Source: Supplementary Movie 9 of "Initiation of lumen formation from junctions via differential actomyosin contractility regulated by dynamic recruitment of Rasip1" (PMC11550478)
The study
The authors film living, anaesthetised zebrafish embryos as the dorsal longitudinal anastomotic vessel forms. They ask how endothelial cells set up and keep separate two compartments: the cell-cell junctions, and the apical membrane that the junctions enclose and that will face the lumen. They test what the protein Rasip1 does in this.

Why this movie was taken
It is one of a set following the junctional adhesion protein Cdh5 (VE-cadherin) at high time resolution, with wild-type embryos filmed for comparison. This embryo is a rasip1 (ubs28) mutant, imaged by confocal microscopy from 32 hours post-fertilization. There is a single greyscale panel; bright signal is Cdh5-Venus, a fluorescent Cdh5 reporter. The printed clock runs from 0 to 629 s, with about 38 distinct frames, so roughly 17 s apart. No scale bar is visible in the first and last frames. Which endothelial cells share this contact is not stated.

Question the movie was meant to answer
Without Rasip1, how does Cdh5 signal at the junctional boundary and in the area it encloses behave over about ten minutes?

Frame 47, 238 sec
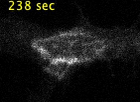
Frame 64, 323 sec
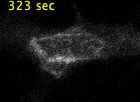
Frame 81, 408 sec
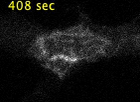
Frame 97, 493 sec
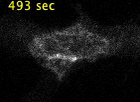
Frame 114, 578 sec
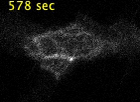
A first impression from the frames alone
The brightest junction is the stretch shared by two neighbouring contacts. Frames: once the spur has an outline and dim interior (from about 204 s), the bright Cdh5 stretch approximately matches the base of the triangle, and ring junction beyond the triangle's corners is much weaker. The match remains as the band becomes a thin line. Inference: the accumulation may be a common wall between two apical patches, bright because two junctional belts or three cells overlap there, rather than a random mutant cluster. The two patches would have to lose this wall to merge into one lumen, so its compaction could be a blocked or delayed fusion step.

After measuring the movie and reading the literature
Bright junction strip above a faint side-pocket
In one fish embryo lacking Rasip1, the brightest strip of an adhesion protein lies between the main cell contact and a small faint triangular extension toward the vessel below, but one colour cannot show whether it is a wall between two contacts or an old junction left behind as the contact grew.

The decisive tests cannot be run: no cell label, lumen marker, image stack or earlier footage exists for this contact. Everything below concerns one contact in one embryo.

When two endothelial cells meet in the forming dorsal vessel of a zebrafish, their junction opens into a ring around the membrane that will line the lumen. In this rasip1 mutant the ring's brightest Cdh5 faces the vessel below, and beneath it hangs a faint triangle. The first reader proposed that the bright strip is a wall shared by two contacts.

The arrangement is real. The triangle has a rim and a dimmer inside, and the strip is 2.1-2.8 times as bright as the right side of the ring. Only one of two ends matches: the right agrees, the left stops about 9 px short. The ring beyond the left corner is nearly as bright as the strip from 102 to 255 s. The strip has its full width from the first frame. As it thins it loses 40% of its signal, twice the loss of the field, while the triangle's signal is steady. This is not compaction alone.

Is the strip bright because two belts add up? With local background removed it exceeds the sum of ring and spur rim in 6 of 6 time windows, so addition alone does not explain it. Without that correction three windows agreed. A wild-type ring without a spur was brighter near the stem in 29 of 32 usable time blocks, but its brightest point lay at the stem in just 16 of 32, and the excess was modest. This is weak support for stem-facing enrichment without a second contact.

The paper offers a simpler account. In this contact it marks old junction moving inward and new boundary outside at two other sites. I favour the same for strip and spur, at about 45%: an older junction with a newer outline beyond. Its formation was never seen. Against it, the spur rim looks closed and the strip lasts 629 s. Flattening of image stacks could also thicken the strip.

Two-loop contacts remain possible. In heg1 and krit1 mutants adhesion sites often form two loops between two cells (PMC11564304), so a third cell is not required. But 0 of 5 other movies shows this arrangement. Nothing in ten minutes shows a wall opening, so blocked fusion is untested.

Fig. 4C shows the strip unmarked and crops away most of the spur. What remains new is a description of one contact.

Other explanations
1. Common wall of two loops or apical patches (first reader), about 25%. FOR: rim, dim interior, right ends agree, band persists; two-loop contacts are known in heg1/krit1 mutants. AGAINST: left ends do not meet; band full width from frame 1; 0 of 5 other movies show it. The sub-claim that brightness is two belts added fails in simple form: with local background removed the band is 392-708 units against 192-278 for right ring plus mean spur rim, 6 of 6 time windows. Without background removal they agree in 3 windows from 306 s (1231 vs 1250; 1154 vs 1138; 1017 vs 1098), but that counts the diffuse pedestal twice. The spur rim measurement is noisy.
2. Projection, about 20%. Z-stacks were flattened by maximum or sum, so a junction running in depth could look thick and bright, and the spur could be the same contact bending into the stem. FOR: a thick band becoming a line. AGAINST: band signal falls twice as fast as total, which excludes pure rotation only if sums were used. Not testable without the stack.
3. Mutant Cdh5 cluster unrelated to the spur, about 10%. FOR: the left edge is nearly as bright away from the spur; band loses Cdh5 while spur does not. AGAINST: stable position over the spur for 629 s.
4. Blocked or delayed lumen fusion: a consequence of rival 1, untested. The wall does not open or break in ten minutes, and no lumen marker is present.

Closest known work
Nearest: PMC11564304 (passages opened). heg1 27/71 and krit1 32/69 adhesion sites become infinity-shaped junctions, two loops made by two cells; a longer linear interface favours loops on both sides; contorted junctions also in 9/57 WT, 7 of 9 resolved by loop retraction. Same: possible two loops around a linear Cdh5 interface. Differs: other genes; loops meet at a crossing; no stem-facing spur in the passages read.
PMC6119192 (opened): junction-based lamellipodia give an old proximal and new distal junction with diffuse VE-cadherin between, about one per 6 min. Differs: at ring poles, and the two junctions merge; here they stay apart for 629 s.
PMC8380458 (opened): rasip1 mutants have reticulated and collapsed junctions, unstable tricellular junctions and isolated luminal pockets. Differs: no bright shared wall in the passages read.
PMC11550478 (source): inward detachment of old junction and new boundary in this embryo.
LEFT AS NEW: only the description, in one contact, of a lasting Cdh5-rich strip above a faint rimmed spur.

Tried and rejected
- Two-belt sum without background removal appeared to fit in 3 windows; rejected after local background removal, 6 of 6 windows. Early spur-rim values in a check are contaminated by the band.
- Band/spur corner co-movement: inconclusive.
- Drift by cross-correlation: upper and lower halves disagree because the tissue deforms, and whole-frame values are dominated by the band; vessel-limb centroids used instead.
- WT stem-finding failed in 3 of 35 blocks, excluded. Later blocks of the first WT plot were empty because that movie has only 49 distinct frames by my threshold.
- A comparable spur with an apical marker was sought in movies 1 and 4; none found.
- Not run: the wild-type near/far ratio on the mutant, so the two excesses are not directly comparable.

